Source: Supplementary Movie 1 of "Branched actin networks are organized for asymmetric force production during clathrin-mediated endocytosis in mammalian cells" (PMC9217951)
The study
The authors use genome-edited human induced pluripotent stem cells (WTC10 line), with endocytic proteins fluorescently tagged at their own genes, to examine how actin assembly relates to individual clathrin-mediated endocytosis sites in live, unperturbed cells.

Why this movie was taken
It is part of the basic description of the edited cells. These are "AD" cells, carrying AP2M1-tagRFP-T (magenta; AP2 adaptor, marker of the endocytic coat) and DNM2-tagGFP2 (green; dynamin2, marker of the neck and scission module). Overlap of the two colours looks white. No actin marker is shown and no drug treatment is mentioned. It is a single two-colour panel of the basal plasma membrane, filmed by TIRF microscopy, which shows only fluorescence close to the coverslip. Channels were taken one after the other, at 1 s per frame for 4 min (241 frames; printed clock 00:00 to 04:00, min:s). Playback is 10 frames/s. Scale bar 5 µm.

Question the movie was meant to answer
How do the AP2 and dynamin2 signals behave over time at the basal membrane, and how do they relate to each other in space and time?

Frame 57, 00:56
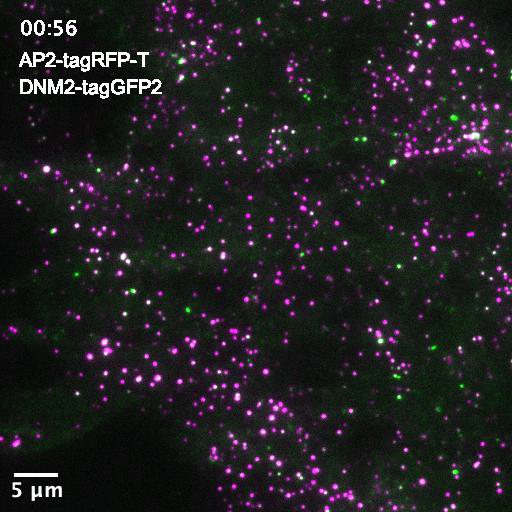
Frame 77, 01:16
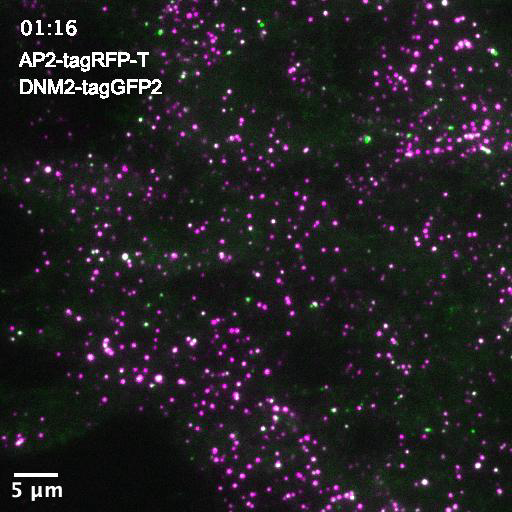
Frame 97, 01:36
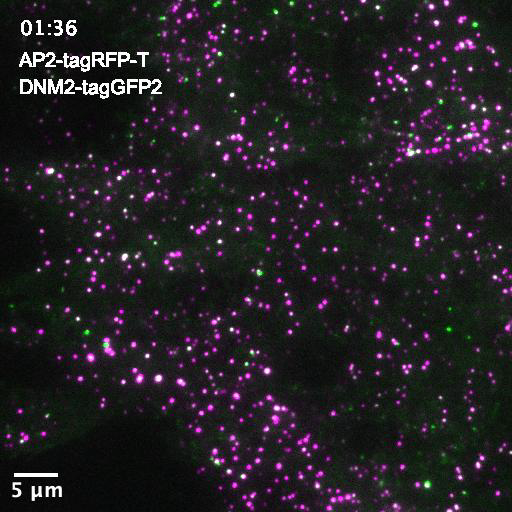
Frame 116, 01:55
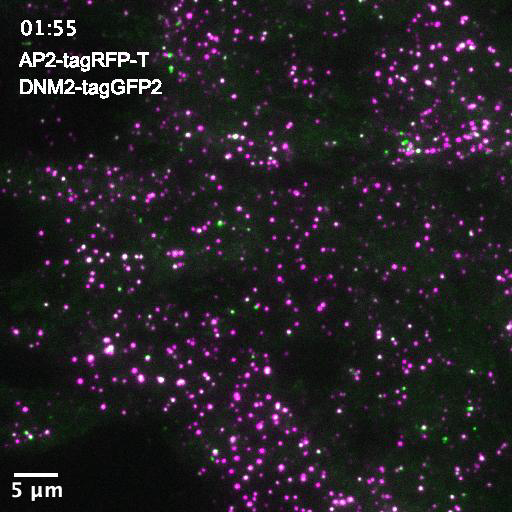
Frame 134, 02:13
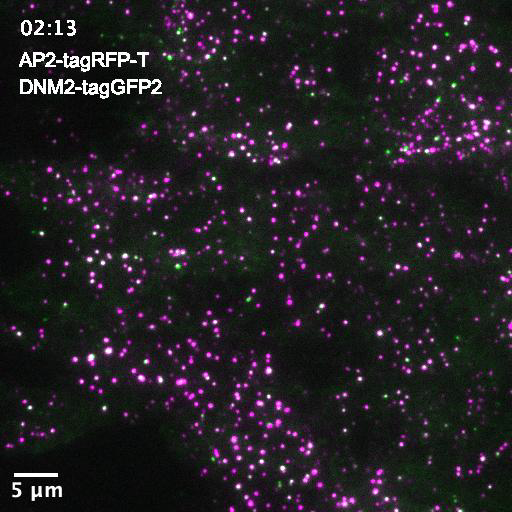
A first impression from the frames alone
Long-lived, stationary dynamin2-rich spots recur in one cell. Seen: besides the two lingering spots in the notes (about 02:47-03:19, and about 02:47 to the end), sampled frames show an earlier dynamin2-rich, AP2-poor spot near this cell's lower margin from about 00:54 to 01:29 at nearly the same place. Its continuity between samples is inferred. Two of the three began on AP2 sites that lost their coat. Known from other work: dynamin2 at a pit usually peaks briefly near scission. Inference: this cell may have necks that assemble dynamin2 but cut slowly, for instance under higher membrane tension or with limited actin help, or dynamin2 may sit at an adhesion or endosome.

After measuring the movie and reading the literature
Long-lasting dynamin spots are not one cell's trait
About 3% of the spots where dynamin outshines the coat (31 of 887) last half a minute or longer, but they occur in all four regions of the field and at similar rates in two other movies, so they do not mark one unusual cell.

The claim that long-lived dynamin2 spots belong to one cell came out against. Events lasting 30 s or more are 6 of 147 in that cell's region and 25 of 740 elsewhere (Fisher p=0.63), which is the refuting result the first reader named. Regions were boxes rather than segmented cells. The proposed mechanism, slow scission from tension or little actin, is untested: nothing here reports scission, cargo access, clathrin or tension, and this movie has no actin marker.

What is seen is three real, continuous spots. A lasts 51 s (frames 44-94), C 37 s (163-199), B at least 71 s (171 to the end). The median green-excess event lasts 8 s, the 99th percentile is 44 s, and 31 of 887 reach 30 s. B and C are nearly stationary; A wanders, has a neighbour that appears to merge with it, and carries AP2 late, so it is not cleanly AP2-poor. All three began on AP2 sites, not two of three.

Long events also occur in the two other three-colour TIRF movies, 51 of 1103 and 31 of 532. With one identical method the rates are 4.4%, 4.8% and 5.4%.

Several averages speak against a dramatic reading. In the main movie the typical long event keeps its AP2 (42 before, 39 at 10-20 s), so B and C are not typical. In Movie 5, AP2 before long events is lower than before short ones (19 v 29). AP2 around the site does not clearly rise at the end. ARPC3 is above control at 55-57% of long and 58-59% of short events; N-WASP is mixed (43% then 26%, v 35% then 30%). A wider window gives slightly more third-channel signal near long events. Two picked examples do grow from an AP2 spot with N-WASP or ARPC3, but two are not a rule.

The best inference, at about even odds, is the long tail of dynamin2 dwell at endocytic sites generally: stalled, large or multi-pit sites. An actin-rich non-pit structure or an endosome remains possible.

The movie's own figure, Supplementary Fig. 1, and Fig. 2c show green-dominated streaks without comment; Supplementary Fig. 2 shows prolonged dynamin2 at a plaque and a splitting site. The averages in Figs 5 and 6 would hide such events. The nearest later paper opened links longer-lived sites to Myo1E and tension. What is left as new is a count. Two relevant papers could not be opened. Saturation and colour compression limit all intensity claims.

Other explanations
1. An actin-associated dynamin2 structure that is no longer a pit (podosome-like or larger uncoated invagination), about 20%. For: Movie 5 x314,y360 grows from an AP2 spot with N-WASP and Movie 2 x289,y348 with ARPC3 (two hand-picked examples); cyan within 4 px is somewhat higher at long than short events (ARPC3 58 v 52; N-WASP 27 v 15). Against: in the main movie the average long event keeps AP2 (42 before, 39 at +10 to 20 s), so AP2 loss is not the rule; AP2 in a ring does not clearly rise at the end (21.5 to 22.8). Needed and not available: adhesion or actin-core marker.
2. Slow scission special to this cell from tension or little actin (first reader), about 5%. Against: p=0.63. Low actin is not seen at long events: ARPC3 above control in 55-57% of 74 long v 58-59% of 567 short events; N-WASP mixed, 43%/26% of 35 long v 35%/30% of 260 short, at start/end. Neither was tested in this movie's cells. Tension is untested.
3. Endosome or adhesion near the coverslip, about 15%. For: dynamin2 with little AP2 late in B and C. Against: stationary, on a former AP2 site. Untested by marker.
4. Tracking or display artefact, about 10% for the population count. For: saturation, compression, crowding; part of A is a merger. Against: B and C are isolated and continuous in single frames.

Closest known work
Nearest opened: PMC9217951 (source, passages and figures): same cells; stalled, plaque and splitting sites with actin. Left as new: only the count and spread of long green-excess dynamin2 tracks.
PMC12956820 (opened in passages): AP2/DNM2-tagged iPSCs; Myo1E at longer-lived and persistent sites, longer lifetimes under raised tension. Same idea of stalled sites; differs because the passages read give CME, ARPC3 and Myo1E lifetimes, not AP2-poor dynamin2 dwell.
PMC2409078 (opened in passages): dynamin in PC12 cells; 82% dynamin2-clathrin colocalisation; a slow dynamin component after the burst resembling clathrin decay. Same: dynamin outlasting the burst; differs in cell type and much shorter time scale.
Not opened beyond the search listing: PMC3323523 (dynamin-actin feedback), PMC3857171 (dynamin at podosomes), PMC5511353 (N-WASP/Arp2/3 and clathrin plaques).
PMC4050721 and PMC4230619 (ids recalled for dynamin2 studies) were unavailable, so absence from print is not established.

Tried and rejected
Raw-green tracking: AP2 leaks into green, so green minus AP2 was used.
Upper-cell enrichment: p 0.54-0.66 at three cut-offs, rejected.
AP2 loss as a rule at long dwellers: main-movie mean AP2 42 before, 39 at +10 to 20 s, 24 only after the end, rejected.
New AP2 puncta around the end: ring 21.5 to 22.8, not supported; Movies 2 and 5 also flat (20.2 to 20.3; 10.2 to 9.2).
Less actin at long dwellers: not seen for ARPC3, mixed for N-WASP.
Longest Movie 2 tracks (up to 108 s) range over up to 19 px, so they are not evidence for stationary spots.
Not measurable here: scission, cargo access, clathrin, tension, and actin at spots A-C.

